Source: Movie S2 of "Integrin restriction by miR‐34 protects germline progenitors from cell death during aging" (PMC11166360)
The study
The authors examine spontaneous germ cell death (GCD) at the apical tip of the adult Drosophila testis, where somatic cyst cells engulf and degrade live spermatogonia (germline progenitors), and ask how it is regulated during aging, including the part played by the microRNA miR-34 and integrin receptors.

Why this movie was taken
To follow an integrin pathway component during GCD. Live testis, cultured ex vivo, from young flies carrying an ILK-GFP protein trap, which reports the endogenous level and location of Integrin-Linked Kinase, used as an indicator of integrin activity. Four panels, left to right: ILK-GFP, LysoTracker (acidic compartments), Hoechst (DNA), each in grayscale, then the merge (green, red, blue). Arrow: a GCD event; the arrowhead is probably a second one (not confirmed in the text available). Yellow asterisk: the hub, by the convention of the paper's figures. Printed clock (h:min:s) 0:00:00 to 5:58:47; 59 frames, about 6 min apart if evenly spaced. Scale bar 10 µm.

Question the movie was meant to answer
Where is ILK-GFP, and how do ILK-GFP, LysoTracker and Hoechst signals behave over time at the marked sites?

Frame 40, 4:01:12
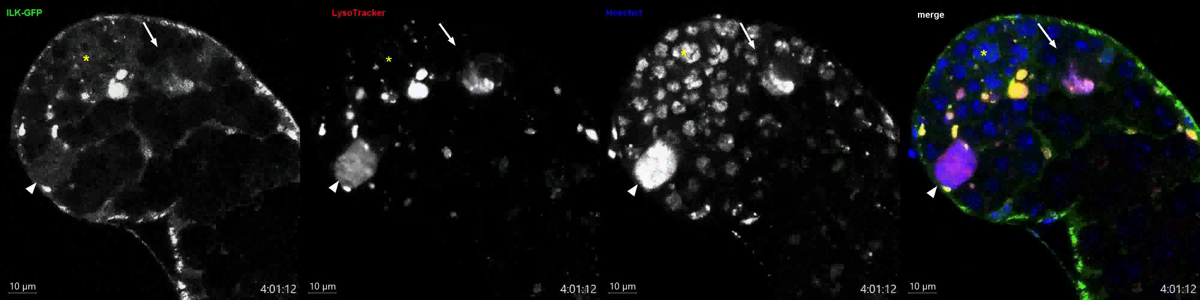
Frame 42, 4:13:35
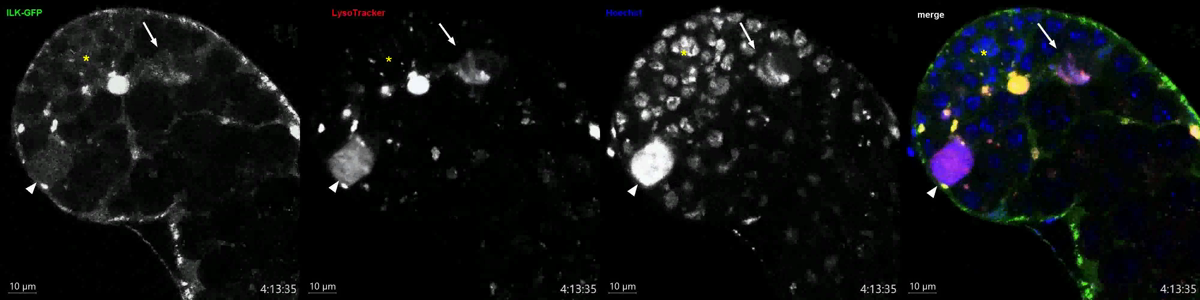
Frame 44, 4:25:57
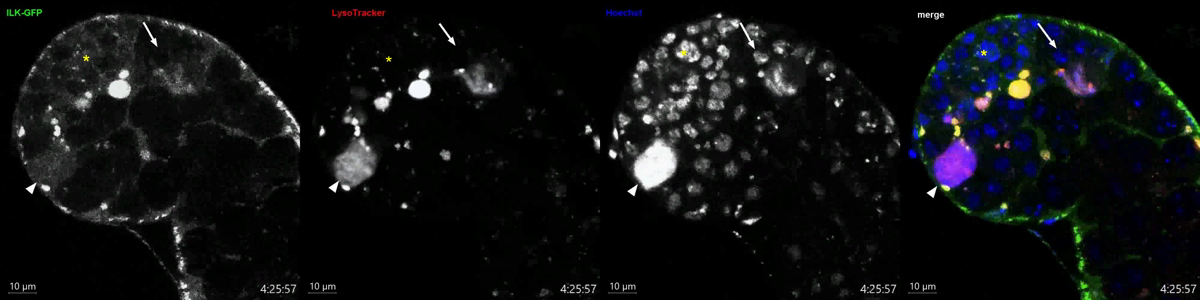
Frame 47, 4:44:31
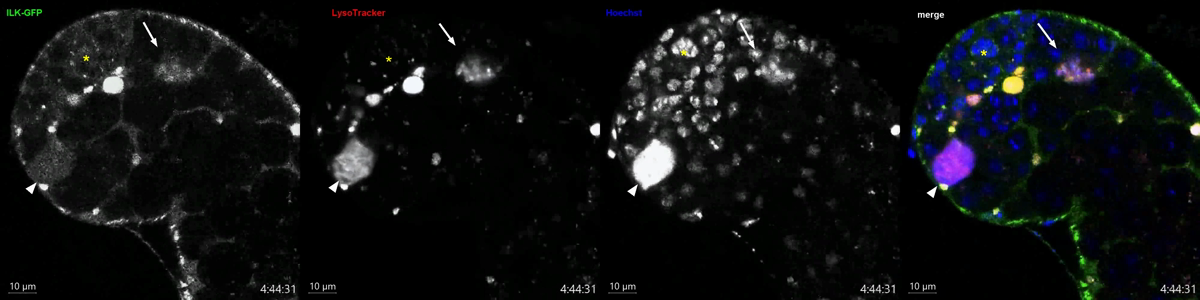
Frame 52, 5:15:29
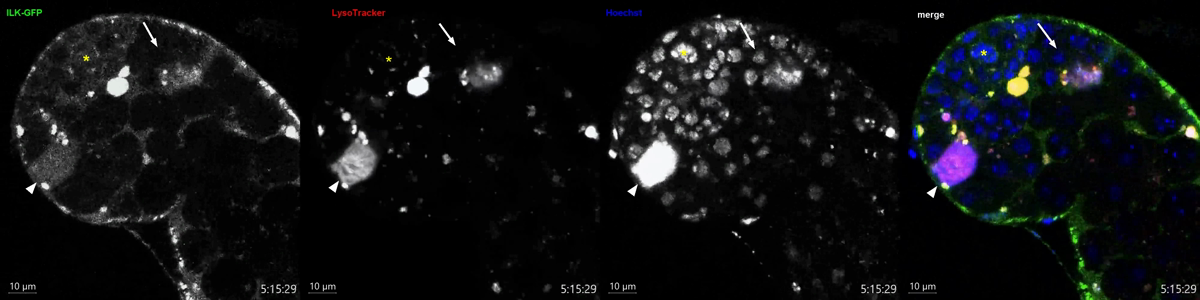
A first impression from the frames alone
ILK-GFP channel signal fills the dying clone late and keeps climbing after LysoTracker levels off. Seen: the clone has little ILK-GFP channel signal while it first acidifies, then a diffuse haze clearly stands out from neighbouring cyst interiors by the end. The earlier notes put the final level at about four times that at 2:28, with LysoTracker flat near the end. The haze fills the clone instead of forming a rim. Inference: cyst cell ILK may enter or gather at cargo only in a late degradative stage. Alternatively, this is growing autofluorescence or Hoechst spill. A filling pattern is unusual for an adhesion adaptor expected at somatic membranes, so the biological explanation would need cyst cell cytoplasm or membrane to penetrate the clone. Because GFP normally dims in acid, real GFP here would imply a non-acidic somatic compartment interleaved with cargo.

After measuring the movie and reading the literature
Late green haze in dying clone tracks acidity
In one testis, the green "ILK-GFP" haze that slowly fills one dying germ-cell clone is real signal, but it follows the acid dye's fine pattern, and other acidic bodies in the same testis also become greener for their acid-dye level, so it cannot be taken as late recruitment of the adhesion protein.

The decisive control, a GFP-negative testis with the same dyes, does not exist in the supplied material, so what glows green is untested. This is one clone in one display-scaled, compressed movie.

A clone of spermatogonia at the arrowhead acidifies about 50 minutes in, compacts and loses its separate nuclei. Green in its core stays near 22 until frame 25, then climbs to 85 at frame 59, almost fourfold, while the adjacent cyst interior is flat. It fills the clone rather than its rim. The rise starts near frame 27, with compaction, earlier than reported, and LysoTracker slows but still climbs, 155 to 172 over the last ten frames. Shrinkage accounts for 1.5-fold at most.

The proposed biology is not supported. If ILK lay in a non-acidic somatic compartment between cargo, green should be bright where LysoTracker is dim, as fixed integrin stains are. The reverse holds: green texture follows LysoTracker in 33 of 33 frames, beyond a shifted control in 32, and follows Hoechst in one. Nor is green special to this clone: in 337 of 338 body-frames other acidic bodies had more green per LysoTracker. At equal LysoTracker, green rises late in the clone (42 to 66), at the arrow event (67 to 111) and elsewhere (109 to 147); the ratio rose in 6 of 6 bodies that could be followed.

Several measurements cut the other way. Among those six, green itself clearly rose in only two; in four LysoTracker fell. The rise elsewhere was smaller than in the clone (1.35 against 1.57 times). Of six LysoTracker-poor tissue regions, two brightened late, so steady ILK elsewhere is only mostly true. Fixed bleed-through predicts 41 where 86 is seen, so something green accumulates or forms. The same laboratory reports a mutant GFP probe that labels no germ cells, which argues against generic green debris.

Ordinary Hoechst spill is unlikely, though photoconverted or acid-shifted Hoechst is open, because Hoechst saturates late. I put dye product or autofluorescent waste at about 50%, GFP or its remnants inside acidic compartments at 35%, and ILK at interleaved non-acidic membrane at 8%.

The source paper already shows the outcome: Fig. 4 appears to show this clone, outlined at 1:07 and diffusely green at 4:50, and the text describes ILK-GFP co-localising with engulfed DNA. The nearest other paper, PMC9205596, describes cyst membrane and a GFP probe accumulating late in dying clones. What is left is the unplotted timing and the match to LysoTracker texture, in one clone.

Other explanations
1) Real GFP (ILK-GFP or a GFP remnant) carried into the acidic clone by cyst membrane or lysosomes, about 35% (the second half of the best reading). For: same-lab mGFP concentrates in dying clones at DNA degradation domains; AV-GFP accumulates for about 4 h with a mutant control reported negative; fixed crosstalk fails. Against: GFP dims in acid (established knowledge); nothing distinguishes it from green dye or waste here.
2) ILK gathered in a non-acidic somatic compartment interleaved with cargo (first reader's proposal), about 8%. For: integrins lie in LysoTracker-free notches in fixed tissue. Against: this predicts green bright where LysoTracker is dim; the reverse holds in 33 of 33 frames. Interleaving finer than this compressed video resolves cannot be excluded.
3) Ordinary Hoechst spill, under 5%. LysoTracker-poor, Hoechst-bright pixels have median green 25, 23 and 30 in the three thirds, with the 10th percentile only 13, 7 and 8. Chromatin is not greener than gaps before saturation. Against this rejection: late regression gives a positive Hoechst coefficient, but Hoechst is clipped then; acid-shifted or photoconverted Hoechst is not excluded.
4) Shrinkage, focus or gain alone, under 3%: up to 1.5x of 3.9x; the adjacent cyst interior is flat.

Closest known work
PMC11166360 (opened): same event, the fill visible in Fig. 4c; it lacks the kinetics and the link to LysoTracker texture. PMC9205596 (opened; nearest independent paper, same lab 2022): cyst mGFP concentrates at DNA degradation domains of dying clones; AV-GFP weak after acidification, then accumulates about 4 h, AV(mut)-GFP negative; similar late timing, different probes. PMC6392149 (opened): photoconverted Hoechst mimics a GFP rise; human cells under strong near-UV laser. PMC4246133 (search abstract only): UV or strong acid turns Hoechst green. PMC4728319 (search abstract only): integrin needed for engulfment in ovary. LysoTracker Red photoconversion is from memory; not found. Left as new: only that the fill begins with compaction near 2:40, continues as LysoTracker slows, and follows LysoTracker texture, in one clone.

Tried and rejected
Linear Hoechst spill: rejected. Fixed LysoTracker bleed-through: insufficient alone. Shrinkage: at most 1.5x. First small-body tracking hopped between neighbours; replaced by fixed-LysoTracker pixels and overlap-linked bodies. My first claim that true ILK structures are flat rested on one node; checking six regions narrowed it, as two rise. The first texture test used five averaged periods; repeated per frame in a check. Clone mask before frame 11 is unreliable and unused. Late Hoechst regression discarded because clipped.

